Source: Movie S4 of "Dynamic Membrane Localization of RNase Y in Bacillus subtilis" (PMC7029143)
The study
The authors image fluorescently tagged RNase Y, an enzyme that starts mRNA decay and is anchored in the inner cell membrane, in living bacteria. They ask how it is distributed and how it behaves over time, and whether RNA supply or partner proteins affect this.

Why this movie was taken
It is the transcription-arrest condition, to be compared with untreated cells of the same strain. Strain SSB2048 makes RNase Y-sfGFP (green) from the native gene locus as its only RNase Y. Cells were grown to mid-log phase in SMS minimal medium at 37°C, treated with rifampin (150 μg/ml, blocks transcription) for 30 min, and placed on an agarose pad. Single-panel TIRF view, which excites only fluorophores close to the glass; continuous illumination, 100 ms exposure, stated duration 20 s. The file has 100 frames, so the interval between frames is unsure. Camera pixel 64 nm (about 33 µm across if not resized); no scale bar or clock.

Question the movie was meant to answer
How is RNase Y-sfGFP distributed, and does its pattern change over time, when transcription is blocked?

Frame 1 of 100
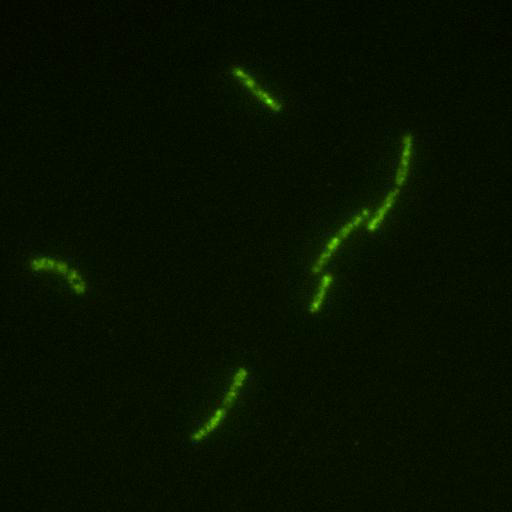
RNase Y starts mRNA decay in *Bacillus subtilis* by cutting transcripts internally, leaving fragments for other RNases to finish. An N-terminal segment anchors it in the inner membrane, while its RNA-binding and catalytic domains face the cytoplasm, so transcripts are thought to meet it at the membrane. The only RNase Y in these rods carries sfGFP, so the fusion is the whole pool of enzyme, though TIRF shows mainly what lies close to the glass.

Rifampin binds RNA polymerase and blocks new initiation. Most bacterial mRNAs last only minutes, so after 30 min the enzyme has probably lost most of its mRNA substrate, while stable rRNA and tRNA largely remain. In *E. coli*, rifampin disperses the short-lived clusters of membrane-bound RNase E and speeds its diffusion (PMC8546579); the test here is whether RNase Y assemblies respond likewise.

RNase Y is still unevenly distributed next to the glass: every cell carries bright foci over a weaker, continuous signal, which suggests clusters coexisting with dispersed enzyme. This view alone cannot show whether some enzyme has left the membrane for the cytoplasm. The foci lie along the whole cell length, with no consistent preference for poles. The signal breaks halfway along the outer rod of the chained group and halfway along the separate rod below the chain's shortest cell, so each is probably two sister cells. An uneven pattern therefore exists without ongoing transcription. Whether foci differ in size or number from untreated cells, or move, one frame cannot say.

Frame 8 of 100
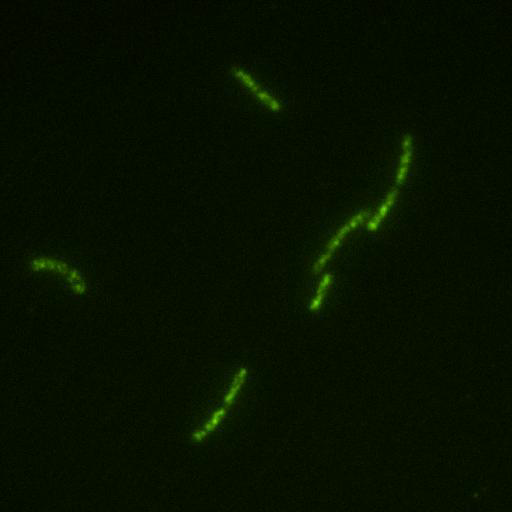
RNase Y is rearranging within the membrane zone while the cells stay put, so its bright foci are short-lived or mobile rather than fixed sites. In the middle rod of the chained group, the strong mid-length focus fades within a few frames and smaller spots appear along the rod. In the isolated straight cell, the bright focus near one end spreads into separate spots; a dip near mid-cell, present from the start, is still there but shallower. Not everything turns over equally: the outer rod of the chain keeps enzyme at the pole facing the middle rod, and the curved cell largely keeps its pattern.

This spans roughly a second if the frames are 100–200 ms apart, which probably fits lateral diffusion of membrane-anchored enzyme or small assemblies, perhaps with subunits joining and leaving. Foci could also slide around the rod out of the TIRF zone, or bleach, though bleaching cannot explain new spots. Some of the foci may be chance, momentary crowding rather than persisting clusters. Ongoing transcription is evidently not needed for this motion.

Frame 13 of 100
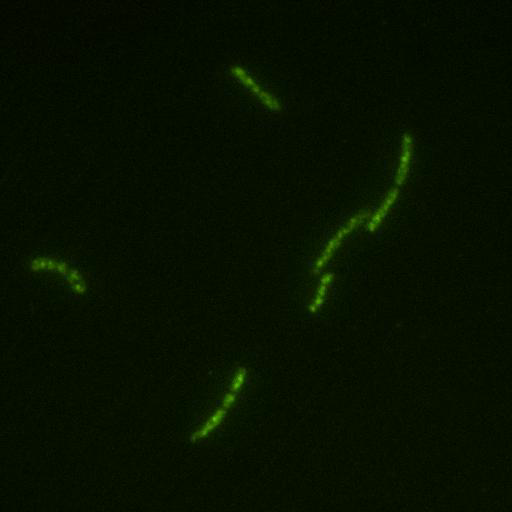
RNase Y keeps redistributing along the membrane, with no shared direction and no drift toward poles or division sites, as expected if enzyme and small assemblies diffuse rather than being transported. The shortest chained cell loses the strong focus at its free end, leaving a string of weaker spots. In the separate pair of cells, enzyme thins at one outer pole while brighter patches appear further inward, and a new dark gap opens within the partner cell. The dip between these sisters stays, so that one probably marks the septum, whereas the mid-cell dip in the isolated straight cell has partly filled and was likely just a momentary gap in enzyme.

The curved cell again changes least, with enzyme still at both ends, so some assemblies may be larger or slower. The chained cells look dimmer and smoother, but bleaching under continuous illumination could explain this; it need not mean that foci dissolve as RNA runs out.

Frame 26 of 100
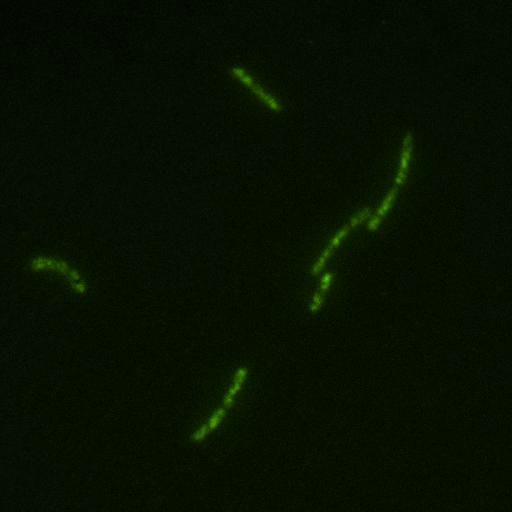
RNase Y keeps reshuffling around a roughly steady pattern: regions that lose enzyme regain it, and foci reappear elsewhere. In the separate pair, the depleted outer pole has refilled and the gap inside the partner cell has closed, so that gap was a momentary lack of enzyme. The dip between the sisters remains the deepest in every frame, which supports a septum there; the same holds for the dip halfway along the outer rod of the chain. That rod's pole facing the middle rod brightens and fades within several frames, while the shortest cell ends with a new bright focus at its sister-facing end.

Such reversals fit mobile enzyme and small assemblies that meet and part, or move in and out of the TIRF zone. Lifetimes differ: in the pair cell farther from the chain, an enzyme-rich patch stays within about 0.2 µm of one site through the whole interval, and the curved cell keeps its coarse pattern, perhaps reflecting larger or slower assemblies. New bright foci despite bleaching argue against progressive dissolution, though only a matched untreated comparison could show whether rifampin alters the motion.

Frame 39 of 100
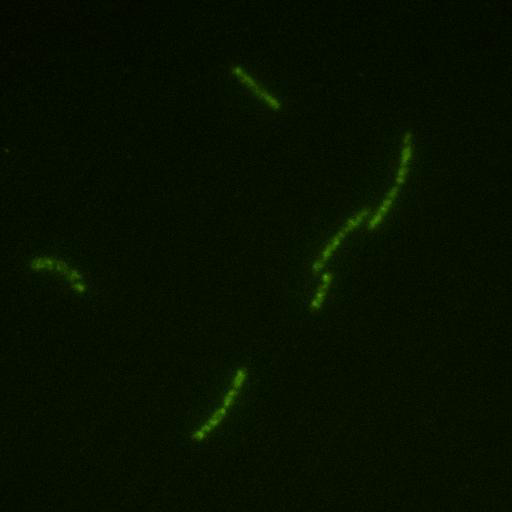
RNase Y keeps forming and losing local assemblies while the overall signal slowly weakens. In the pair cell farther from the chain, the long-lived enzyme-rich patch shifts about 0.6 µm toward the sister boundary over roughly five frames and then disperses, leaving a more even row of spots; it may be one assembly that moved, or an old one fading as a new one formed. The shortest chained cell holds its sister-facing focus longer, but it weakens while enzyme becomes relatively brighter at the free end. The middle rod of the chain briefly looks almost smooth, then turns beaded again, so enzyme can spread out and regroup.

The curved cell still keeps enzyme-rich ends and a weaker middle, perhaps because larger assemblies move slowly or because its curved body touches the glass unevenly.

The dimming occurs in all cells, as bleaching would predict, so it is not evidence of RNA-dependent dissolution. Foci keep appearing although little mRNA should remain; some may therefore hold enzyme not engaged with transcripts, but that is a guess, since this signal reports position, not cleavage.

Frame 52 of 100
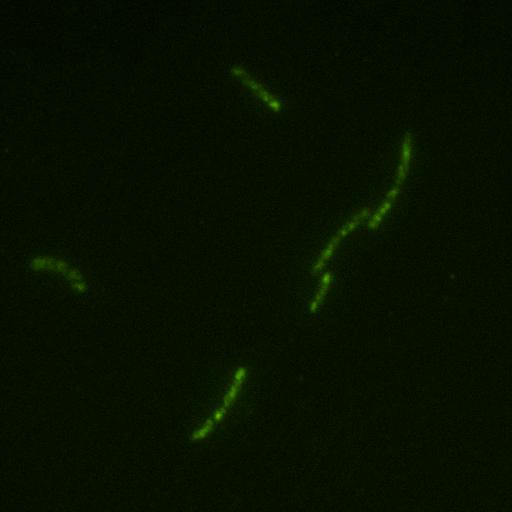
RNase Y still gathers and disperses locally, and its preferred spots shift even within one cell. In the isolated straight cell, enzyme was spread fairly evenly, then beaded along the middle, and now forms a bright focus at one end while the opposite end is weaker. In the separate pair, the outer pole of the cell nearer the chain brightens for several frames and then eases but stays enriched, and a compact focus now stands out near the sister boundary in the other cell. The shortest chained cell is again brighter at its sister-facing end, reversing the earlier shift, so enzyme can leave and return to these ends.

The outer rod of the chain keeps an enriched stretch toward its free end while beads change elsewhere, probably a slower or repeatedly refilled region. The curved cell retains its coarse pattern but looks smoother, which dimming alone could produce.

A gap as deep as the pair's boundary now lies beside it, but such gaps come and go, whereas the boundary dip is the deepest in most frames of this interval and stays in place, as a septum would.

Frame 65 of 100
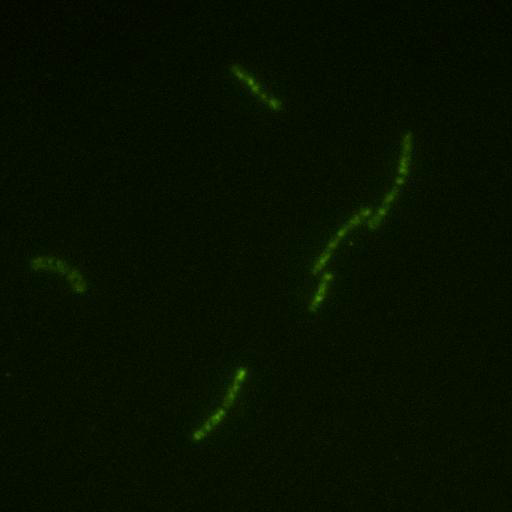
RNase Y keeps exchanging between foci and dispersed enzyme, and few spots outlast the interval. In the isolated straight cell, the strong end focus disperses within a few frames and enzyme spreads more evenly before new beads form along the rod. The outer rod of the chain loses its enriched stretch near the free end, gains and loses a bright patch at the pole facing the middle rod, and then gathers a new focus in its outer half, so none of these was a stable binding site. The shortest cell's sister-facing focus also gives way to enzyme nearer mid-length.

The separate pair's enriched outer pole is the exception: it stays well above that rod's average, though fluctuating, probably because a larger assembly diffuses slowly or because mobile enzyme keeps refilling it. The compact focus near the sister boundary has spread into a row of spots, and the neighbouring gap has filled while the boundary dip remains, as expected of a septum.

As bleaching leaves fewer fluorescent molecules, chance crowding could account for more of the beading, so late spots are weaker evidence of true assemblies.

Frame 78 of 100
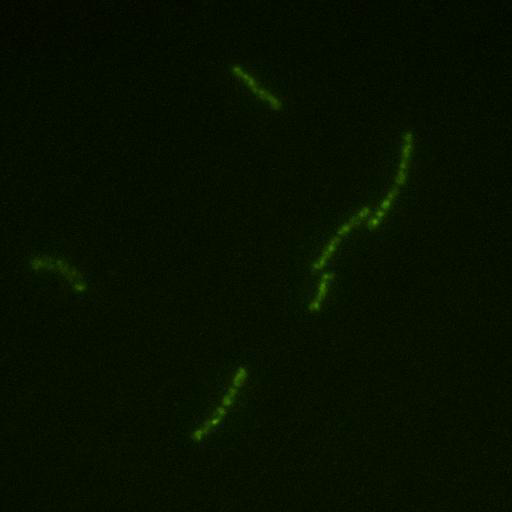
RNase Y still moves freely within most cells and regroups at different sites. In the outer rod of the chain, enzyme at the pole facing the middle rod brightens, fades within a few frames and returns, ending as a row of beads in that half. The shortest cell again becomes brighter at its free end, and the isolated straight cell smooths out, beads, then smooths again, as expected for small assemblies and single enzymes meeting and parting.

The separate pair's enriched outer pole is less prominent than before but still brighter than that rod's average, so its enrichment fluctuates without being lost. The curved cell, otherwise still coarse-patterned, now has a compact focus at one end.

A narrow dip halfway along the outer rod stays in place in every frame while beads around it change. It is probably a septum, making this rod two cells of about 3 µm, since membrane enzyme cannot cross a completed septum. The separate pair's boundary dip also keeps its place and is the deepest in most frames, though nearby gaps at times come close to it.

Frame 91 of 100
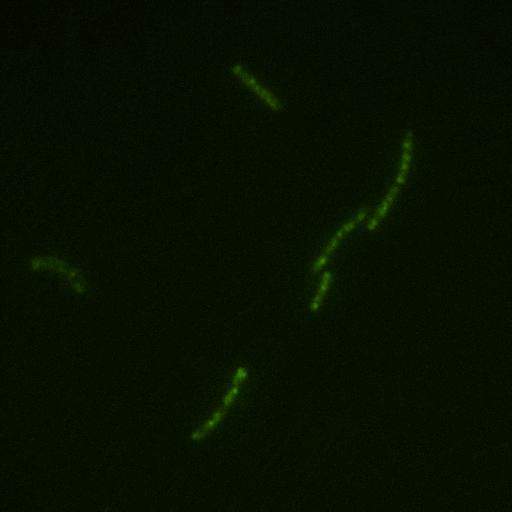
RNase Y still regroups within each cell after many cycles of gathering and dispersal, so lack of new transcription has not frozen it in place. In the pair cell farther from the chain, the row of beads blurs into a more even signal and then breaks into new patches. The shortest cell's enzyme shifts to its sister-facing end, evens out, and ends with a compact focus back at the free end, while the middle rod beside it gains one near the pole facing it. The curved cell's end focus fades.

The other pair cell's outer pole brightens again into a compact focus. It is probably a site that mobile enzyme keeps refilling, or a slower assembly that moves in and out of the TIRF zone. The dip halfway along the outer rod is shallower in the last frame, but it remains in the same place and is the deepest in most frames, so brief filling by blurred light from neighbouring foci explains this better than loss of a septum.

This movie by itself shows that motion persists under rifampin, not whether its speed or cluster size has changed.

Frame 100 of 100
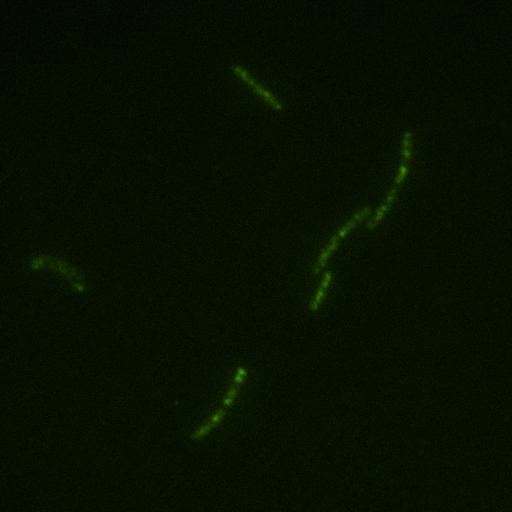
RNase Y is still mobile at the end of the record, and foci keep forming although about half of the fluorescence has gone. In the outer rod of the chain, enzyme gathers over the last few frames into a bright focus in the half toward the free end, while the pole facing the middle rod weakens. The middle rod loses its enrichment at the pole next to the shortest cell and ends beaded along its length; the shortest cell's free-end focus also spreads into a row of spots. In the isolated straight cell, a bright spot appears in one half and, as it fades, another appears in the other half, which could be one moving assembly or two separate encounters.

The separate pair's enriched outer pole persists, supporting a slower or repeatedly refilled site. Gaps blur and reopen in its other cell, while the boundary dip keeps its place. The curved cell again has enzyme-rich ends, and its pattern has turned over far more slowly than in any other cell.

Overall, blocking transcription neither disperses RNase Y uniformly nor immobilises it in most cells. Fleeting foci probably combine small assemblies with chance crowding; their dependence on RNA needs a matched untreated comparison.

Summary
RNase Y is anchored in the inner membrane, so transcripts are thought to meet it there. After 30 min of rifampin, most mRNA has probably decayed, while stable RNA largely remains. At the start, every rod carries foci over a weaker, continuous pool of enzyme. By frame 13 (about 2.5 s if 100 frames span 20 s; half that at 100 ms per frame), the strong mid-length focus in the chain's middle rod has gone and a gap has opened in the separate pair. That gap closes by frame 26, and over frames 26–31 a long-lived patch in the pair shifts about 0.6 µm and then disperses. By frame 52 (about 10 s) foci stand out at one end of the isolated straight cell and within the pair. By frame 78 (about 15.5 s) the straight cell is more even and the pair is beaded. At frame 100 foci still form, although cells have lost 45–65% of their signal, as bleaching would predict. The enzyme shows no shared direction of movement, which fits diffusion with brief association, although chance crowding and movement out of the TIRF zone probably contribute.

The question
With transcription blocked, RNase Y remains distributed along the whole cell length, as foci coexisting with dispersed enzyme, and the pattern keeps changing. In every cell but the curved one, signal along the cell fluctuates by nearly 20% of the mean, and these fluctuations lose half their correlation in about two frames (0.2–0.4 s). New foci cannot be explained by bleaching.

The wider question is answered only partly. Neither foci nor motion requires ongoing transcription. In the untreated movie of the same strain (Movie S3), RNase Y also fluctuates, but by only 5–7%, with a half-time near 0.4 s. That hints at stronger foci under rifampin without an obvious change in tempo. It is weak evidence: those cells are crowded, hazier and look broader, so focus or TIRF depth may differ, and the frame interval here is uncertain. Residual RNA means that independence from RNA is not shown. The result contrasts with *E. coli*, where rifampin disperses RNase E clusters (PMC8546579). Single-molecule tracking in *B. subtilis* reported faster RNase Y shifting away from the membrane after rifampin (PMC8565344), but whether such tracking data are valid is disputed (PMC8945944); TIRF cannot test that shift.

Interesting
First, in the separate pair, the outer pole of the cell nearer the chain becomes enriched from about frame 20 and averages 1.3–1.5 times that rod's mean from frame 27 on, although single frames fluctuate. It may be a slower assembly or a site that mobile enzyme refills. Confidence is low to moderate, from one cell. Bleaching the pole and timing its recovery, with single-molecule tracking, would separate these.

Second, two dark breaks keep their place throughout, one halfway along the separate pair and one halfway along the chain's outer rod; each is the deepest dip in about nine of ten frames, while other gaps open and close. They are probably septa or sister-cell junctions, dividing these rods into cells of about 3 µm. Confidence is moderate to high. A membrane dye and a division marker would confirm this.

Third, the curved cell is different: over eight frames its pattern stays highly similar (correlation about 0.8, against 0.2–0.4 in the others), it looks broader, and it dims most. Its enzyme might form larger or less mobile assemblies, or the cell might be in a different physiological state or contact with the glass. Confidence is high that its pattern changes more slowly, low for the cause. Tracking many cells with a membrane label and a viability or membrane-potential dye would help.

